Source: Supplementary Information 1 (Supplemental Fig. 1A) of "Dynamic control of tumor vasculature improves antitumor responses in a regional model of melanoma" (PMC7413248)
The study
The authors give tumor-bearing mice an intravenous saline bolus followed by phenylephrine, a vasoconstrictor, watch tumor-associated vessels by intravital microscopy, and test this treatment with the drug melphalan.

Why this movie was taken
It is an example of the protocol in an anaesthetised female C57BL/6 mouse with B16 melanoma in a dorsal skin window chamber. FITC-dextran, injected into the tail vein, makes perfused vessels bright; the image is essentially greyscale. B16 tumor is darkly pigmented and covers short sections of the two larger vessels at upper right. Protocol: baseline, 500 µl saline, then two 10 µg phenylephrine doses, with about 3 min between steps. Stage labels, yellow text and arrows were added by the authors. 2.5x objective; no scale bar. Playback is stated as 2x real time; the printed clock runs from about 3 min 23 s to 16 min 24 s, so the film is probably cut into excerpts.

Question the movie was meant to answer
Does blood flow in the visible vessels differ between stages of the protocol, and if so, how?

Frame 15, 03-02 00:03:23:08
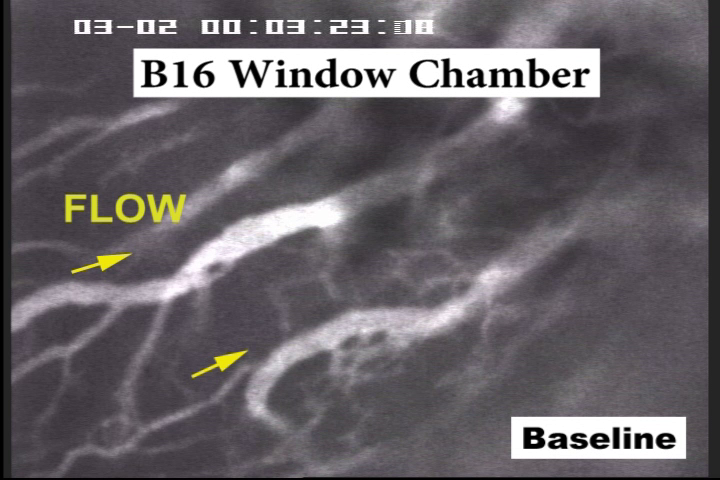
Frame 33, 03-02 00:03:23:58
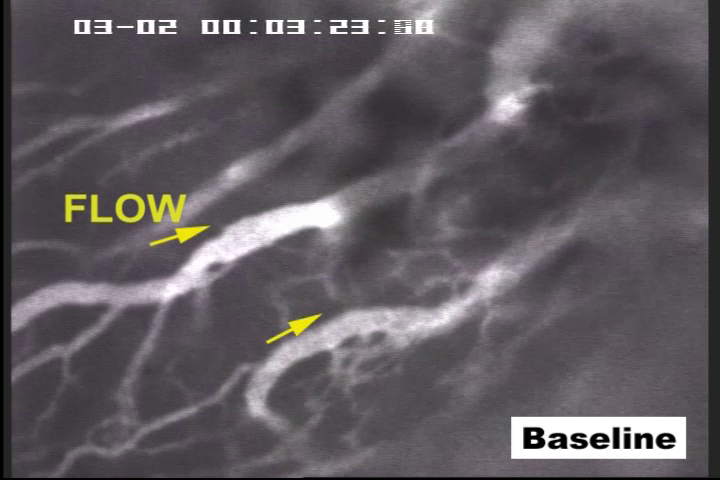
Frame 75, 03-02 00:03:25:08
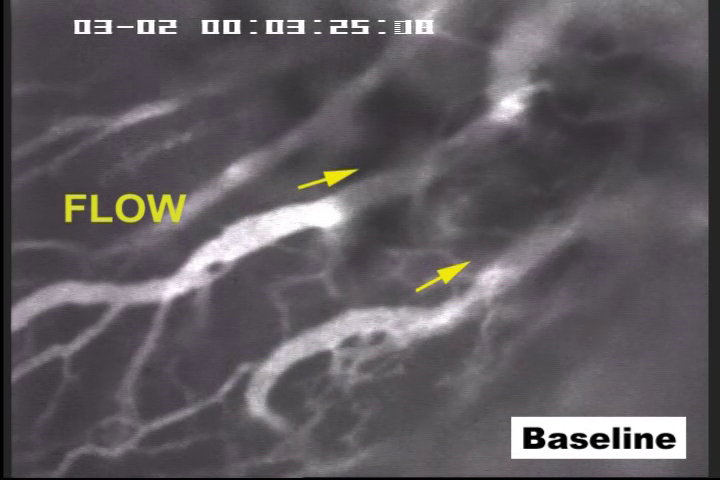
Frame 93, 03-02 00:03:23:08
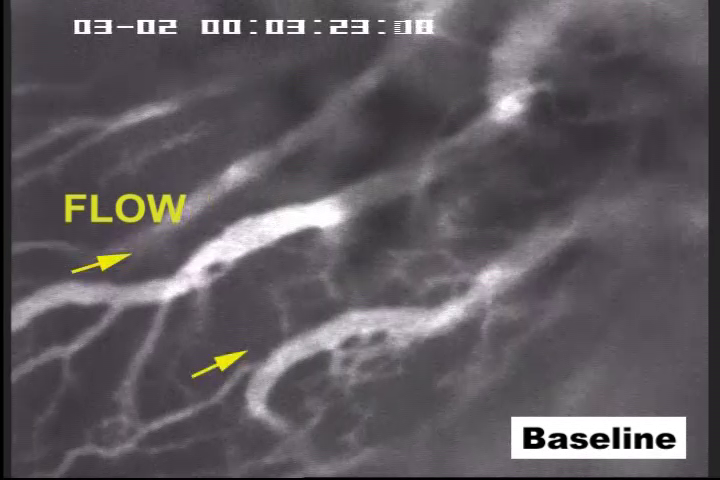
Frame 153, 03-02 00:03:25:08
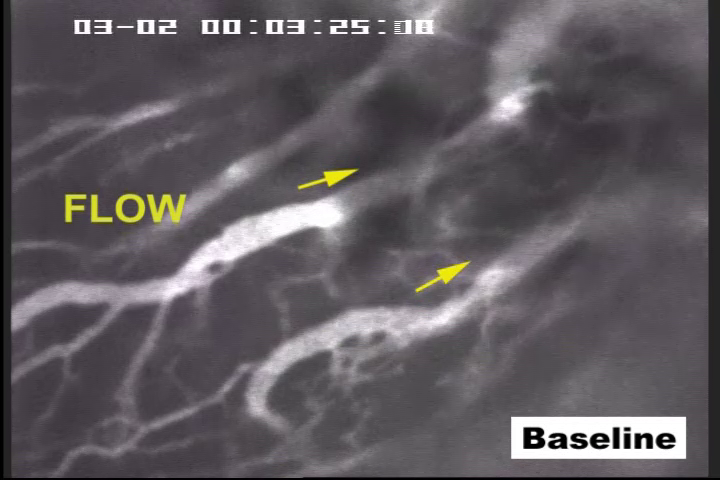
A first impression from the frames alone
A counter-stream leaves the tumor side in the lower vessel before any vasoconstrictor is given. Seen: at baseline and again after saline, the notes record grain in this stretch moving away from the tumor at about two vessel widths per second, while blood upstream in the same vessel runs toward it. The authors' arrows do not show this. A dark stripe beside this stretch makes the vessel look split into two limbs. Known: collecting networks can have stagnation points where opposed streams meet and leave by a side branch. Inference: the later reversal may not be a new flow path. An existing watershed near the tumor could move upstream once inflow from normal skin weakens. Alternatives are two vessels overlapping in depth, or grain too weak to track reliably.

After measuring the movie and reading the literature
Blood runs backwards beside a tumor before drug
In one mouse skin window, a short stretch of what looks like one vessel beside a melanoma carries blood away from the tumor while the rest carries blood toward it, before any constricting drug is given; whether this is two overlapping vessels or a true meeting point cannot be settled from the film, and the idea that this divide later slides along the vessel is not supported.

What could not be tested comes first: the film has no depth, and flow beyond the junction could not be tracked. Whether the two opposed streams are connected is therefore open.

The observation itself holds, in 2 of 2 independent pre-drug excerpts, in one of two large vessels of one mouse. At baseline, blood in the main stretch of the lower vessel runs toward the tumor at about 5.3 px per kept frame. At the bright junction near the pigmented tumor, and in the narrow limb just left of it, grain runs the other way at about 2-3 px per frame. Displacement grows with lag, and the reversed patch returns after saline. The same method recovers the annotated forward and reversed flows. Tissue controls are near zero at short lags, with two small exceptions (lower strip at bolus, upper strip at dose 1). The authors' arrows do not show this patch, and the upper vessel has none.

Its meaning is undecided. Overlap of two vessels is slightly favoured (about 48%): at baseline opposed motion lies abreast a few pixels apart, a bright band lies obliquely against a grey vessel, and no adequate outlet is visible. A true confluence with a hidden outlet is nearly as likely (about 43%). Forward motion slows along the lower edge and dips on the upper edge before the meeting zone, and in the saline excerpt reversed motion fills the readable width without a forward stream abreast.

The suggested sequel, a resting divide that moves upstream to produce the drug's reversal, is not supported. After the second dose the main stretch runs backwards at about 3.4 px per frame, while the tumor-side stretch, which should keep running away from the tumor, is near zero or weakly forward. That measurement is weak: intervals exclude zero at lags 2-3 only. After the first dose there is an unreliable hint that the counter-stream persisted. No excerpt shows a divide moving.

The paper describes left-to-right flow, slowing, stasis and late reversal; its velocity plot has no negative value before phenylephrine. CT26 showed no counter-stream; 4T1 was untestable. The nearest paper opened, on pial collaterals after artery ligation, shares competing-pressure reversal but not the setting. What is new is one measured example. It cautions that one arrow or mean velocity per vessel may merge opposed streams. A depth stack with sparsely labelled red cells would decide.

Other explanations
1. True confluence with a hidden outlet into depth or the small lower plexus (about 43%). For: the bright band merges visually with the main vessel; opposed streams meet near x 430-440; forward slowing on the lower edge and partly on the upper edge; reversed flow across the readable width at bolus. Against: opposed motion abreast at baseline, and no adequate outlet visible. A laminated junction draining out of plane would fit both.
2. First reader's sequel, that the resting divide moves upstream after phenylephrine (about 5%). Against: after dose 2 the tumor-side stretch should still run away from the tumor; at lags 2-3 it is slightly forward and otherwise near zero. For: dose-2 tracking is weak, and at dose 1 there is an unreliable hint that the counter-stream persisted (-2.5/-5.3/-5.5 px, playbacks disagree). No excerpt shows the divide in motion, so its path was not observed.
3. Artefact: drift, compression, noise or aliasing (about 3%). Against: displacement grows with lag, repeats in 2 of 2 pre-drug excerpts, and the same code recovers the annotated forward and reversed flows. For: two tissue strips gave small non-zero values, with weaker growth with lag or correlation than in the vessel.

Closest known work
Nearest opened: PMC7067739 (keyword passages read), retrograde flow through pial collaterals at once after artery ligation. Same: local direction set by competing pressures. Differs: brain arterioles, induced by occlusion.
PMC7413248 (source, opened): same movie; reports reversal only after phenylephrine.
PMC12450458 (passages read): brain network simulation in which segment direction is uncertain under boundary pressures; simulation, not tumor.
PMC4757793 (passages read): human tumor vessels; the returned passages did not describe opposed streams.
PMC8823427 and PMC12028601: search openings only, not opened (same group's abstract; venous steal concept).
Nine searches found no report of this resting counter-stream, but they cover titles and abstracts only.
Left as new: one measured example, in one mouse, of opposed streams in an apparently single tumor-side vessel before any vasoconstrictor. That neighbouring vessels can carry opposed flow is established knowledge.

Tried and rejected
First 2D PIV maps were spoiled by moving arrows, overlay borders and unstable normalisation; replaced by a check. Dose-2 centerlines in checks were misplaced by about 100 px; those dose-2 lower-vessel results were discarded and remeasured. Lag-1 peaks are pulled to zero by compression, so longer lags were used. Hints of forward flow beyond the junction, which would have favoured overlap, did not reappear in a check and are not relied on. My earlier statement that the forward stream does not slow was too strong and is withdrawn: a check shows slowing on the lower edge and a dip on the upper edge. The abreast finding is now limited to baseline.

